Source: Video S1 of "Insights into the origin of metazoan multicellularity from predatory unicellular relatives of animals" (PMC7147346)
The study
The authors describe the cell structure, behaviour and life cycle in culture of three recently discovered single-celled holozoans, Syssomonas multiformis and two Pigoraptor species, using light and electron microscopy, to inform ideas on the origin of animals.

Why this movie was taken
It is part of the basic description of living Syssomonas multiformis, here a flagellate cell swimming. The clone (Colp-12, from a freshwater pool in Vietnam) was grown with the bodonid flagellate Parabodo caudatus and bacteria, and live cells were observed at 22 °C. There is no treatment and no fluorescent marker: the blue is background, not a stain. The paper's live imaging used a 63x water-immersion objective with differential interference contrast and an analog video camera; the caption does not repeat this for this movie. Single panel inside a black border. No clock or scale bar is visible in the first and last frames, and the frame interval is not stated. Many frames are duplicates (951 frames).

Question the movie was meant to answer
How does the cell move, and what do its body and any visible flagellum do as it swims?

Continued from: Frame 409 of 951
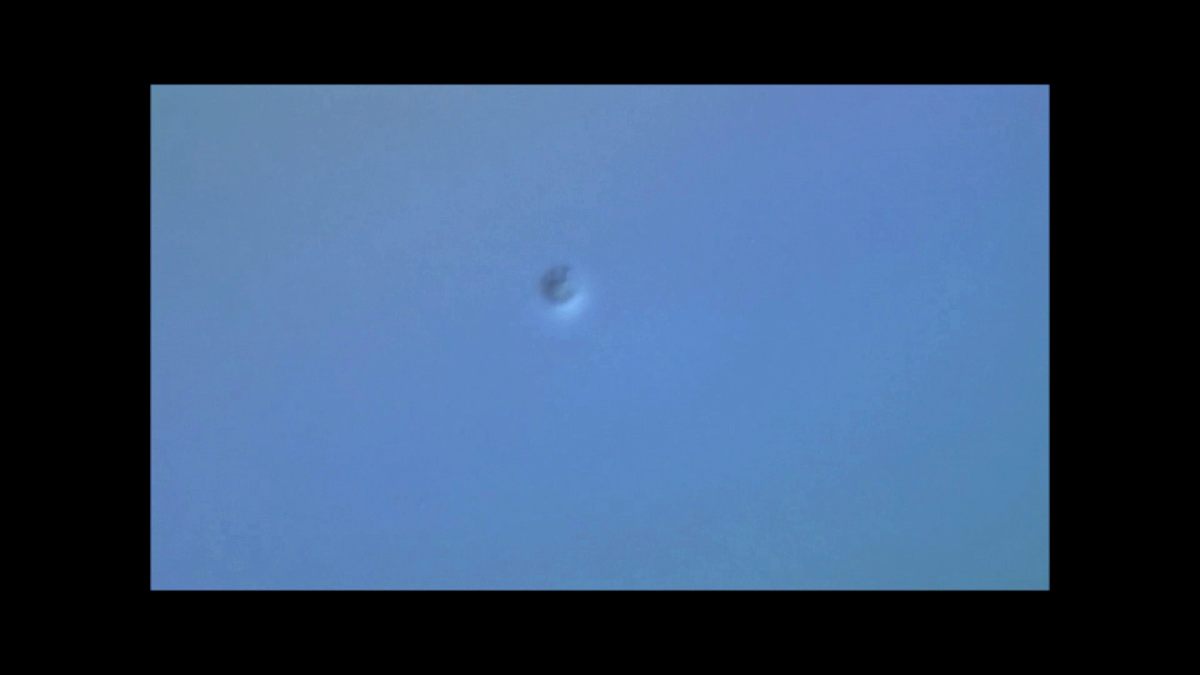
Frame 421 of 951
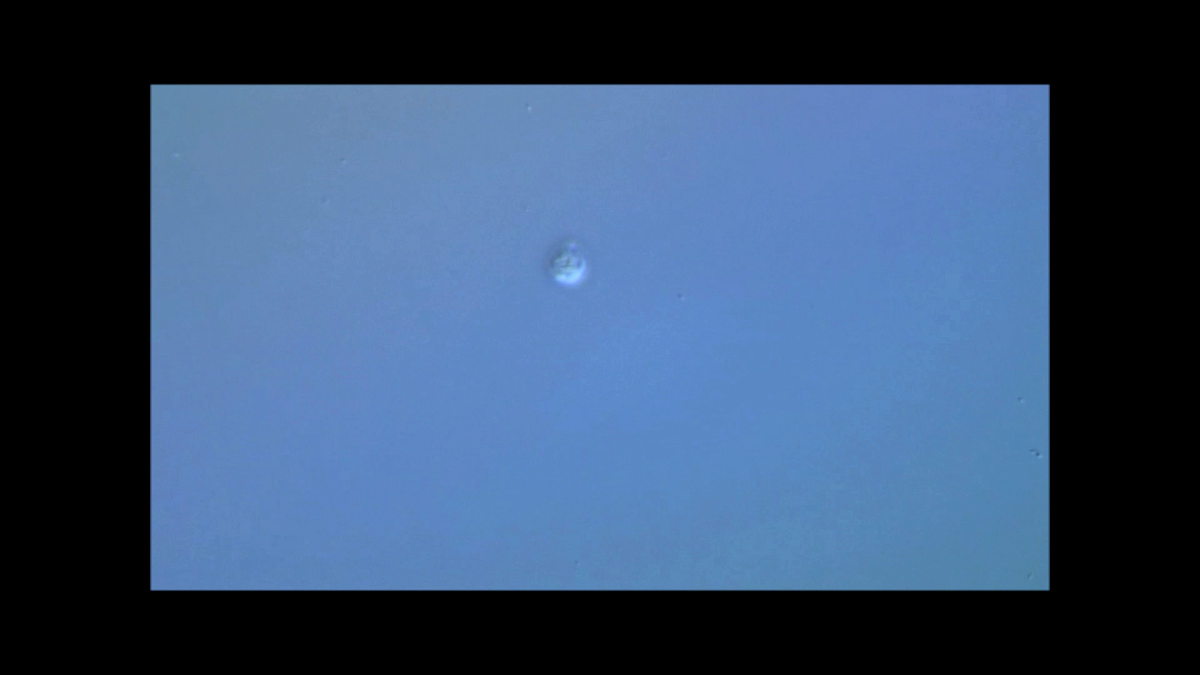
The cell keeps moving the same way, probably under continued flagellar thrust. It gains a little over half a diameter, roughly 6 µm. The first part comes while the body is still returning to focus and no speck is clear enough for comparison. Once specks sharpen they stay almost still while the cell moves on by a further 1 to 3 µm within a few frames, so this part is its own. That is no slower than its usual pace here, so the apparent early push owes more to the difficulty of locating a blurred body than to any loss of thrust.

A small pale bump returns at the leading edge and persists over several successive views, making the outline slightly tapered. It also lay in front when first seen, so a real anterior bulge or peripheral vacuole is now more likely than I suggested when it vanished; a short pseudopodium is not excluded.

The inclusions rearrange, but focus sweeps through the cell as the specks appear, so this adds little evidence for rotation. The flagellum stays unresolved.

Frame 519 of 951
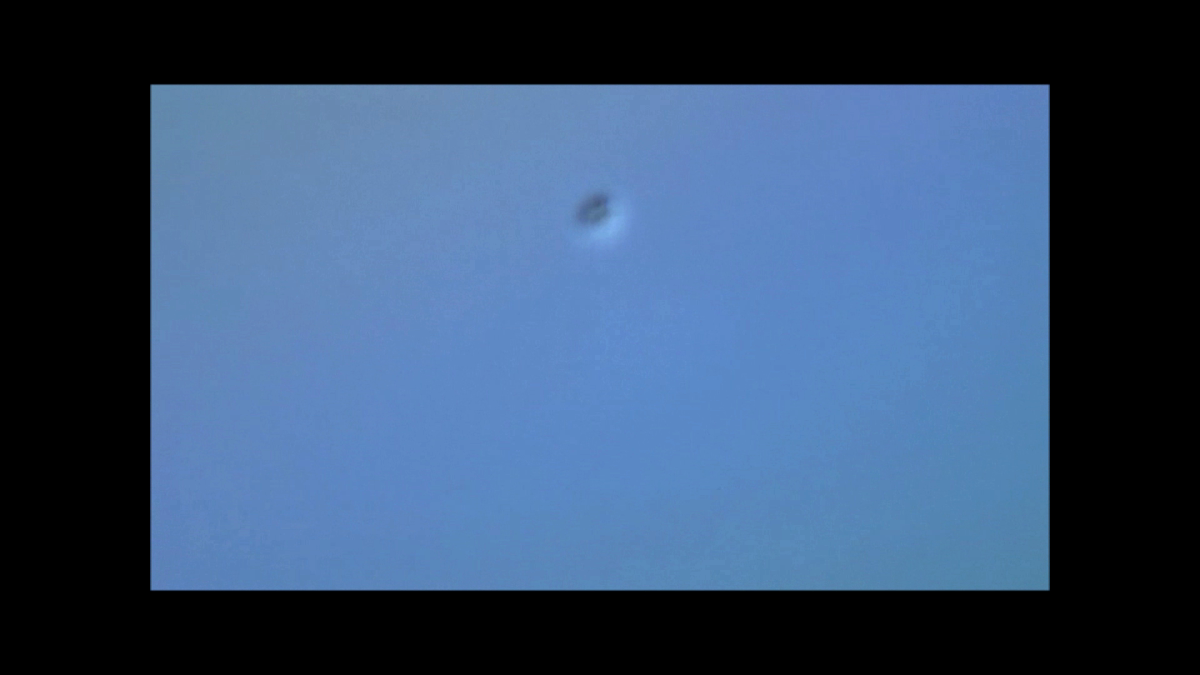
The cell keeps swimming body first, and the flagellum comes back into view trailing behind it. Midway, a faint, nearly straight filament can be traced from the rear of the body back along its recent path, its visible end about three body lengths away. No travelling bend is resolved, so thrust from its beat remains inferred.

An abrupt displacement of about three diameters backward is probably recentring, because the cell then resumes its former direction with a slight sideways lean. It gains roughly three diameters, almost halts while jerking back and forth by 2 or 3 µm, then advances about one more. Two faint specks stay nearly still through the halt and as the cell moves off again, so the pause is probably the cell's own, a brief loss of net thrust. Most of the earlier gain cannot be checked in this way.

The body blurs pale, sharpens, then blurs dark, crossing the focal plane by vertical swimming or refocusing. Inclusions differ between sharp views, compatible with rotation.

The sharper outline is round, with pale profiles just inside the leading edge, so the bump I favoured as a bulge was more likely a peripheral vacuole or inclusion.

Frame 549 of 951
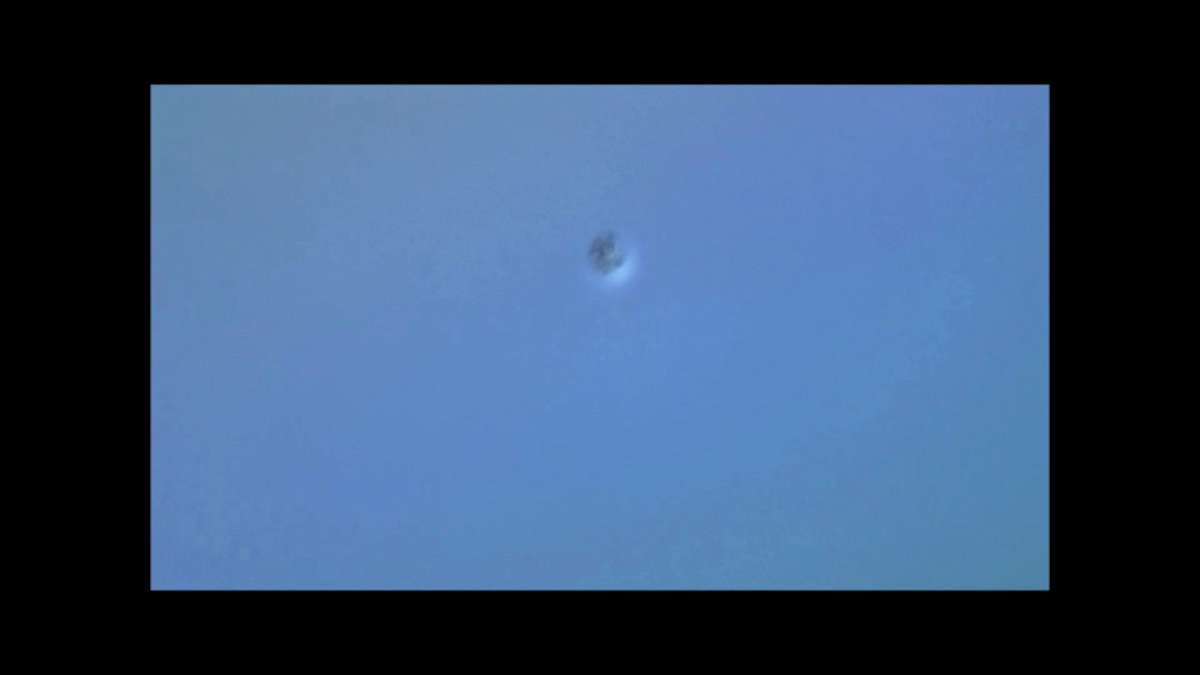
The cell first moves on along its earlier heading, with its flagellum trailing, and is then carried back the other way. The forward gain is about half a diameter, probably under continued flagellar thrust. During the most blurred stretch, a faint speck ahead of the cell stays almost still while the cell gains about 3 µm, so this step is probably its own, within the error of locating a blurred body.

Early on, while the body is far out of focus, the flagellum shows as a faint, nearly straight filament directly behind it. The leading end is therefore the same as before, and the filament's sharpness beside a blurred body suggests that the two lie at different depths.

The return covers about one and a half diameters and speeds up toward the end. It resembles the earlier recentring movements and is not good evidence of backward swimming, although the speck is lost on refocusing and cannot confirm this.

The body comes back into focus with clear inclusions. Their pale and dark profiles shift modestly between the last two similarly sharp views, compatible with slight rotation. The notch-like indentation near one margin is probably internal relief rather than a change of shape.

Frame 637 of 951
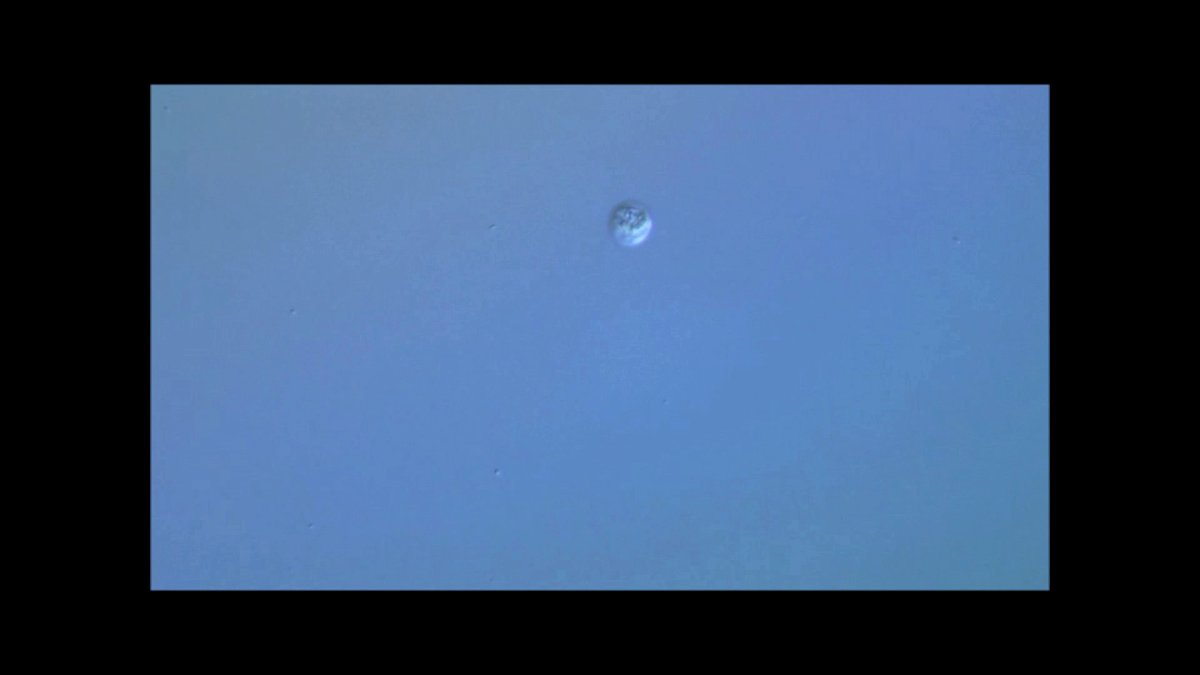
The cell creeps forward while its flagellum trails and its interior keeps turning, probably under weak net thrust. Early on, while the body is a diffuse shadow, the flagellum appears as a straight, oblique filament that meets the rear of the body and points away from its slow advance. This settles which end leads: the cell has not reversed, although the flagellum now lies at a more slanting angle than when last seen. It is lost again as the body sharpens, probably because it slopes out of the focal plane.

The cell shifts by almost one diameter in all, part of it confirmed against faint specks. Once several specks sharpen and stay almost still, the cell gains only about 2 µm. Body and specks remain in focus together, so little of its motion can be hidden in depth and the slowing is probably real.

That stretch also gives some of the best evidence for rotation. Beneath a round, steady outline a bold, branching pattern of inclusions sweeps steadily one way across the body, at right angles to its path, as it breaks up into smaller profiles. A cell rolling about its swimming axis would do this. Cytoplasmic streaming remains possible.

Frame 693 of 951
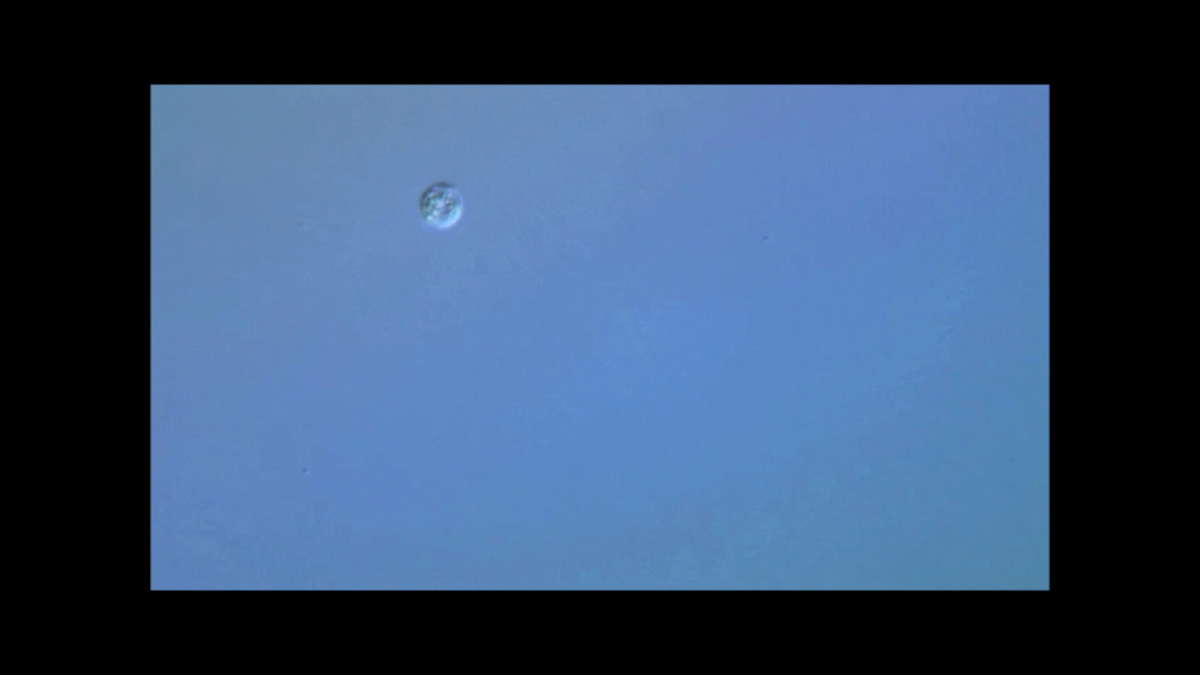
The cell continues its slow swimming, probably under weak but sustained flagellar thrust. Its sideways displacement of over four diameters is not swimming: three well-separated specks shift almost identically, so the field moved, most likely as the observer repositioned the cell. This strengthens the same reading of earlier large jumps. Measured against the specks, the cell gains only about 0.4 diameter, roughly 4 µm, in small, fairly even steps nearly at right angles to that shift. A slight late movement back is also shared by a faint speck, so it is not a reversal.

The inclusions keep sweeping the same way across a compact, round outline, both before the shift and over several sharp views after it, passing from broad pale streaks to finer granules. A consistent drift at right angles to the path is what a body rolling about its swimming axis would show, so rotation remains the likeliest cause, although cytoplasmic streaming could also carry inclusions one way and late fading of the specks suggests some focus change.

The flagellum stays unresolved, so its beat cannot be read here.

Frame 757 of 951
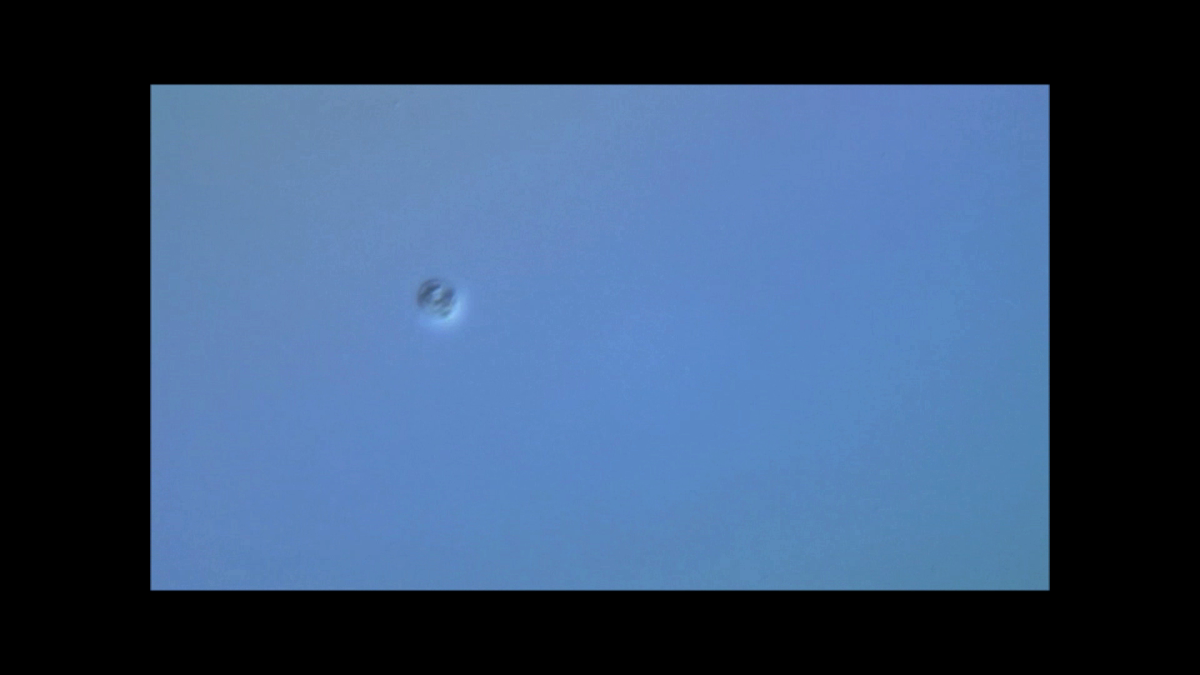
The cell slows almost to a stop while its interior keeps turning. Its apparent travel of about two diameters is field movement: separate specks shift the same way, in the same two bursts, and slightly farther. Measured against them, the cell gains only about 3 µm, opposite to that displacement and nearly all in the first half. In the second half it stays within about 1 µm of its place among several specks. Body and specks are sharp together there, so travel in depth is unlikely to hide much swimming, and net thrust has probably fallen close to zero.

The inclusions do not pause. They pass from a central cluster to a bright patch near one margin, then to streaks across the body, drifting the same way at right angles to the swimming axis while the outline stays round. Rolling of the whole cell, probably a counter-turn to a flagellum that still beats, explains this well. Because the drift goes on without travel, streaming of the cytoplasm is also a serious alternative.

A very faint streak may leave the body at the rear, where a trailing flagellum should lie, but it is too weak to identify. Finally the body blurs and darkens as the nearby specks disappear, so refocusing is more likely than a vertical excursion alone.

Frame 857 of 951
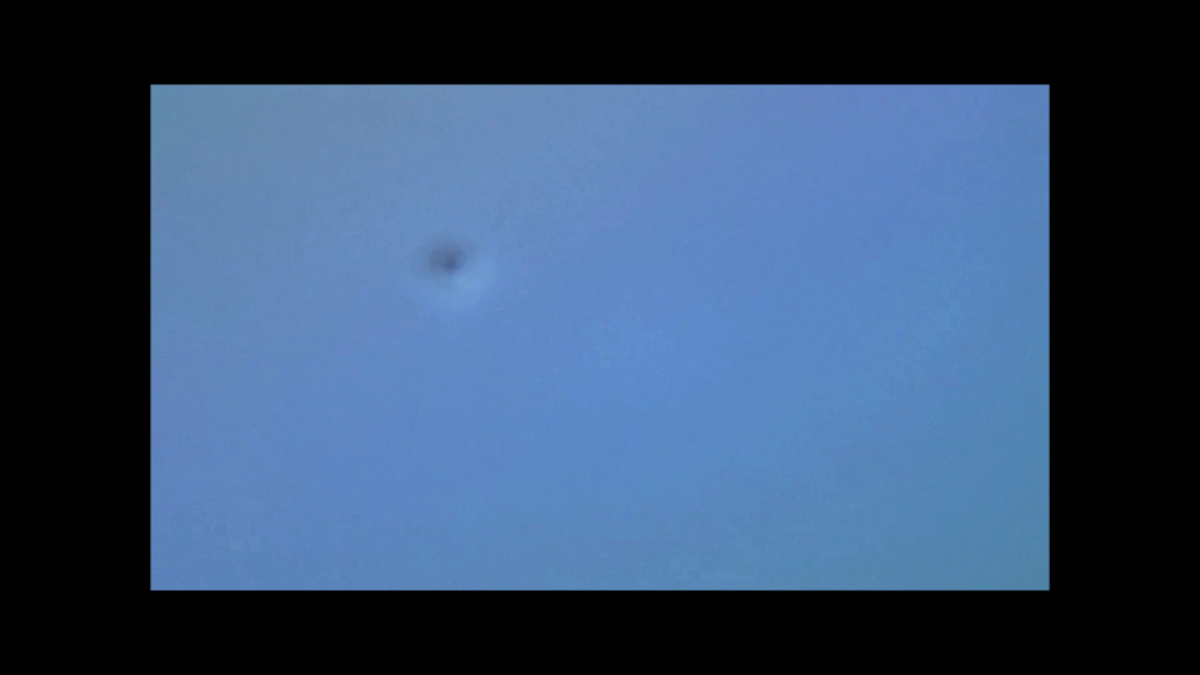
The cell swims body first again, with its flagellum trailing. A faint, gently oblique filament appears behind the blurred body, pointing away from its advance, with a visible stretch starting well over one diameter from the body and ending about three away. It is almost certainly the flagellum, which makes the leading end clear again and lends weight to the weak streak I noted before. It shows while the body is far out of focus, so the flagellum probably slants through depth. That helps explain why it is usually lost when the body is sharp. No bend is resolved, and it fades again as focus changes.

The body moves by a little under one diameter, roughly 8 µm, barely at first and then fairly evenly, leaning to one side at the end. No speck can be followed, so field movement may contribute.

The body passes from pale to dark and diffuse, crossing the focal plane by refocusing or vertical swimming. Its broad shadow is therefore not swelling, and rotation cannot be judged here.

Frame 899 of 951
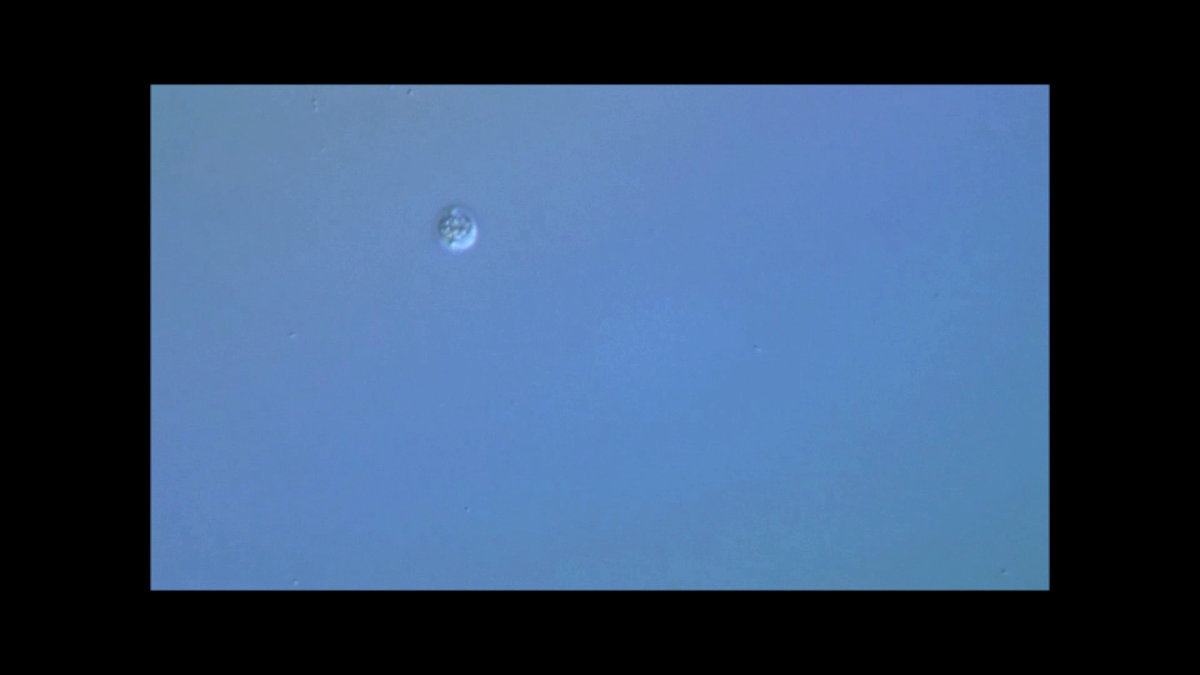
The cell keeps swimming slowly, with its flagellum still trailing, and part of this advance is confirmed against its surroundings. Early on, while the body is a diffuse shadow, a stretch of the flagellum remains in focus well behind it, pointing away from its advance, and then fades. The cell gains roughly 0.7 diameter in all, haltingly while blurred and more steadily as it sharpens. Locating a blurred body is uncertain, and no speck can be followed reliably through that phase. Over the last stretch, though, separate specks stay almost still while the cell moves on by 2 to 3 µm, a quicker pace than in its slowest phase, so thrust has probably picked up.

The body sharpens as specks appear around it, so the observer has probably refocused to catch up with a cell at another depth. Its compact, round outline is back, confirming that the broad shadow was blur.

The granular inclusions change from an off-centre cluster to a more even scatter between the last two sharp views, compatible with rotation, though a small focus change could do the same. The flagellum is unresolved beside the sharp body, which fits its slanting through depth.

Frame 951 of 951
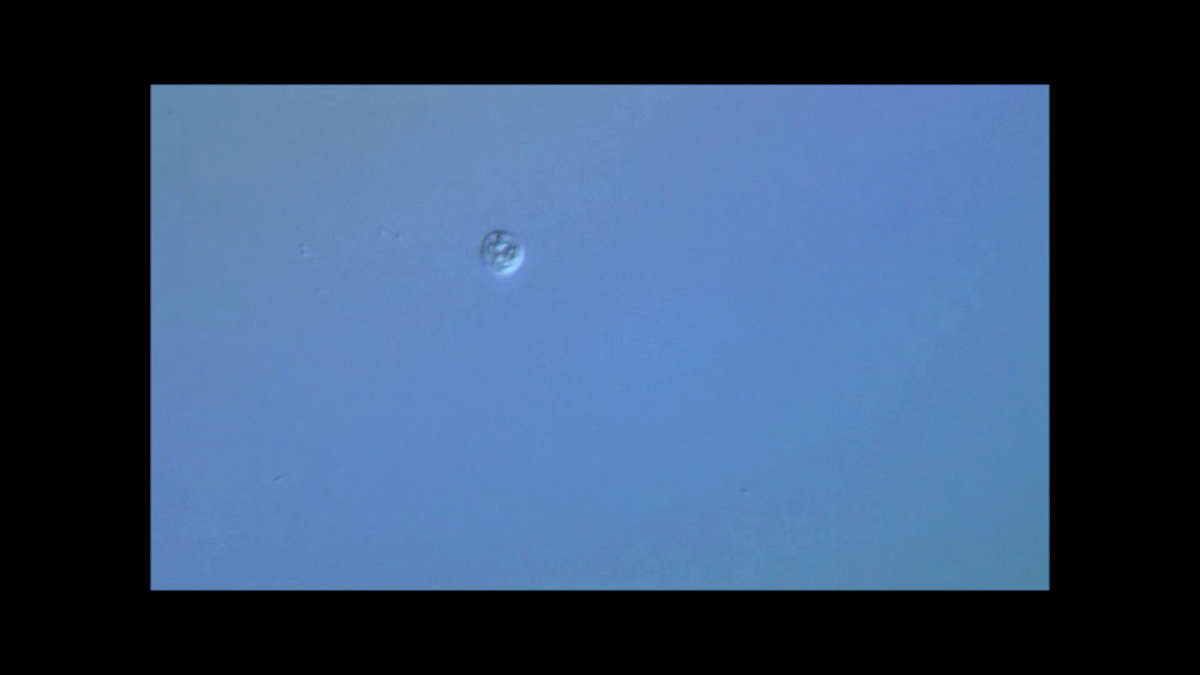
The cell swims forward strongly again, most likely under renewed flagellar thrust, and its flagellum is seen driving from behind. It gains about three diameters, roughly 30 µm, on several widely separated specks, in a nearly straight line, rising from about 40 to 70 µm per 100 frames. Most of this comes while the specks stay almost still. The rest comes as the whole field moves the other way, probably because the observer recentred it, so the cell's late apparent retreat is not a reversal. The contrast with its earlier near-stop shows that the cell can change its pace several-fold without changing its heading much.

Just before the recentring the flagellum shows clearly as a gently curved filament that leaves the rear of the sharp body and trails for about three body lengths along its path. No travelling bend is resolved even now, so the active part is too fast, too small or out of plane.

After a brief blur, the inclusions pass from scattered granules to off-centre streaks and then a branching pattern, beneath a round outline with no pseudopodia. This favours rotation, though focus also varied. The movie ends supporting body-first swimming with a trailing flagellum and probable rotation; the beat itself was never resolved.

